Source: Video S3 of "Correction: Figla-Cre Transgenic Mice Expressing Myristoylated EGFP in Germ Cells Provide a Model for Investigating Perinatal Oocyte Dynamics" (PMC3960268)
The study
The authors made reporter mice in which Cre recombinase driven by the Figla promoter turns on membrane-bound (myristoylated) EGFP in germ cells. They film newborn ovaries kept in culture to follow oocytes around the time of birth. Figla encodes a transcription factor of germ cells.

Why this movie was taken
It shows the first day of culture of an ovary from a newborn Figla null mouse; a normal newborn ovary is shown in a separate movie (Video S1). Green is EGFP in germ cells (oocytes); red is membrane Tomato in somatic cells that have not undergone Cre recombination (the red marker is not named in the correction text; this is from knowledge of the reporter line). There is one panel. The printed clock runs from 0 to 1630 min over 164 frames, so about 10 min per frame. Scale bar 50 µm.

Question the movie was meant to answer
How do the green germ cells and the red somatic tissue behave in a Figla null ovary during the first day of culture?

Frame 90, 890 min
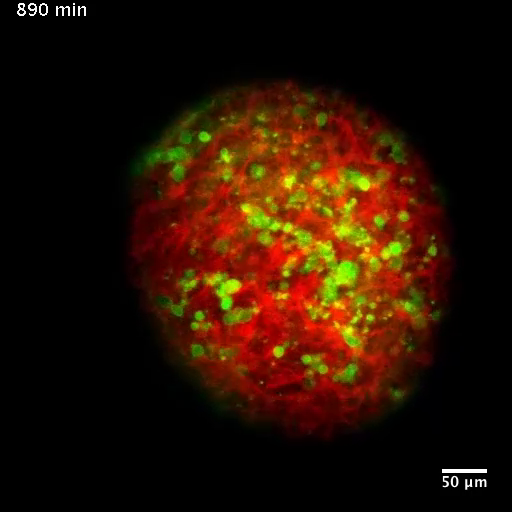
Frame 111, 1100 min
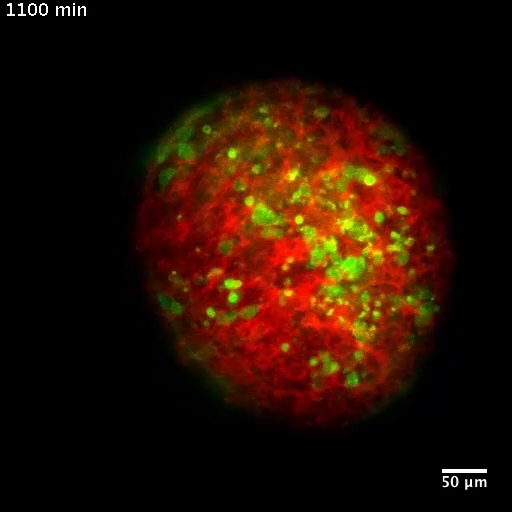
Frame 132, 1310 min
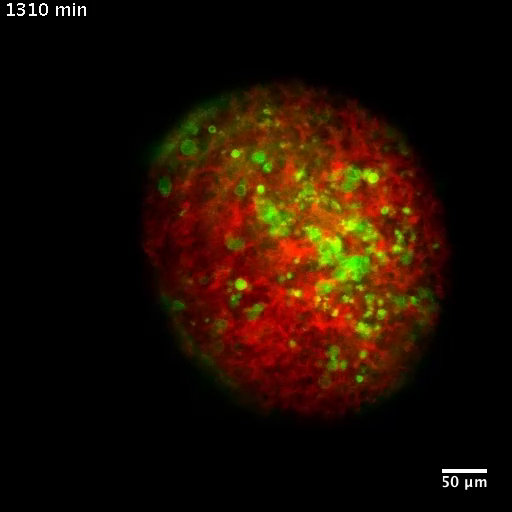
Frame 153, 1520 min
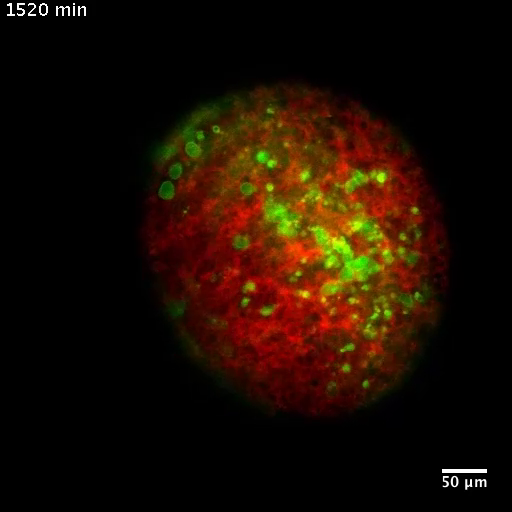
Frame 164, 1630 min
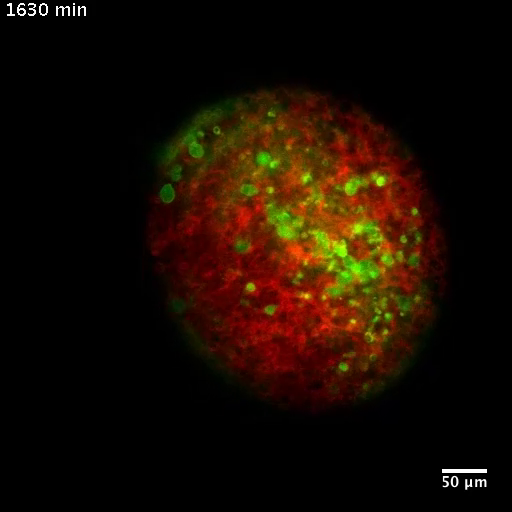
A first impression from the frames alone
A compact EGFP- and Tomato-positive sphere stays stable for hours, collapses within about 30 min, and its remnant rounds up again. Seen: three bodies draw into one bright smooth sphere by about 1280 min. It holds its shape to about 1450 min, is dim and irregular by 1480-1490 min, and is again a small round body at 1630 min. Other oocytes do not show obvious loss over the same interval. Inference: a long plateau followed by abrupt loss resembles a threshold event, such as late membrane rupture, phagosome acidification quenching EGFP, or digestion inside a neighbour, more than gradual fading. EGFP is acid-sensitive and Tomato much less so (established), so a drop in EGFP with Tomato retained would favour acidification.

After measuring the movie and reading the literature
A dead egg cell's green ball suddenly breaks down
In a mouse ovary that is losing its egg cells, one round green body keeps a steady brightness for over four hours, then loses about 40% of it within half an hour and becomes misshapen and smaller; what causes this is not shown.

What cannot be settled comes first. The cause of the green loss is untested: the mouse has no pH-stable tag in the corpse, no death or membrane marker, and only a projection is available. The one test of engulfment that could be run went against it as a general cause: a red body arrives at 1 of 24 abrupt losses, no more than in controls (p = 0.55), and not at the target.

The step itself is real in the one body described. It holds 200.8 ± 6.6 grey levels from 1170 to 1450 min, then drops 86.9 in 30 min, where the largest 30-min fall on the plateau was 14.5. Its area shrinks from 91 to 54 px and the lost green does not reappear around it. It becomes kinked, then rounds up smaller. Registration, sharpness and 53 other bodies are steady; one of the 53 falls as much.

Two parts of the first description fail. Three bodies do not pool into one, because the sphere gains no green as its neighbours fade. Tomato in the sphere is not shown: its red lies between that of its two flanks at nearly all sampled frames, and the remnant turns yellow as it moves onto red that was there before.

Nor is the event alone. I count 24 unique abrupt losses, several of which, mostly early, look like drift or crowding. Played backwards, the same scan finds 7, all at or before frame 60; after frame 60 it is 12 losses to 0 gains. Random movement in depth should give both, so it is disfavoured. One-way drift out of a stack with 10 µm steps is not excluded.

I conclude that a dead oocyte body breaks down abruptly (0.7), cause open. Rupture releasing cytosolic EGFP (0.3) is attractive because these oocytes carry cytosolic and membrane EGFP. Uptake by a neighbour and digestion or quenching in a cell already holding it get 0.2 each. The one loss with a red body (y 310, x 212) resembles engulfment but is a single case.

The nearest paper is the source article, PMC3882233, which reports oocytes dying inside the gonad and, on occasion, engulfed by somatic cells; I read text and legends only, since no figure could be opened. Corpse fragmentation is also known in mouse ovary and rapid corpse acidification in fly macrophages. What is left as new is one time course and a count from one ovary. The normal-ovary movie could not serve as a control.

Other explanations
1. Rupture releasing cytosolic EGFP, 0.3. For: the cells carry cytosolic and membrane EGFP, so loss of the soluble part could leave a smaller remnant. Against: nothing separates the pools.
2. Uptake by a somatic cell, 0.2. For: 1 of 24 losses (y 310, x 212) shows a compact red body appearing at 1200 min, red gain 47 against a control 95th percentile of 40, with green then fading against it. Against: 23 of 24, the target included, show no such arrival; red excess does not rise at 38 losing windows (medians -4.3, -1.5). A red cell already present would be missed.
3. Acid quenching or digestion inside a cell already holding the body, 0.2. For: about 25 min acidification in fly macrophages, EGFP pKa about 6. Core red does go from about 124-127 to 160 after the loss. Against: a fixed spot at the remnant's later position already reads 146-163 before and 148-163 after, so the remnant moved onto existing red; quenching alone does not predict kinking.
4. One-way movement in depth, 0.25. For: planes are 10 µm apart, and the body is about 13 µm. Against: steady neighbours, kinked shape, 12 losses and 0 gains.
5. Whole-field focus, bleaching, splice, display: below 0.02.

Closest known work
NEAREST: PMC3882233 (opened): same movie, oocytes die in place, remains engulfed on occasion. Left as new: the plateau-then-step time course of one body and the count of abrupt losses.
PMC12796176 (opened in passages): mTmG mouse ovary, dying oocytes break into membrane-bound debris absorbed by surviving oocytes. Same reporter and fragmentation; differs in genotype, eater, and no abrupt green loss in the passages read.
PMC7612538 (opened): fly macrophages take up corpses in 5-7 min and acidify them in about 25 min; similar time scale, different organism, real pH probe.
PMC11024195 (opened): mCherry-EGFP corpses lose EGFP and keep mCherry in acid phagosomes; the test that this mouse cannot give.

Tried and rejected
Fusion of three bodies. Green-loss-with-Tomato-kept as proof of acidification: not testable here. Red arrival as the general cause: 1 of 24, p = 0.55. Red rise at losing windows: none. Red gain at the target: percentile rank 0.24-0.91 by position. My earlier reading that a neighbour probably takes part (0.55) was lowered after; my earlier flat statement that the sphere is a hole in red was narrowed after a check. Of the 24 flagged losses several, mainly before frame 60, look by eye like drift or crowding rather than collapse; 7 reversed gains in that early part show the method's false positives. Earlier count of 41 windows was overlapping and is replaced by 24 unique. One script crashed and was rerun.

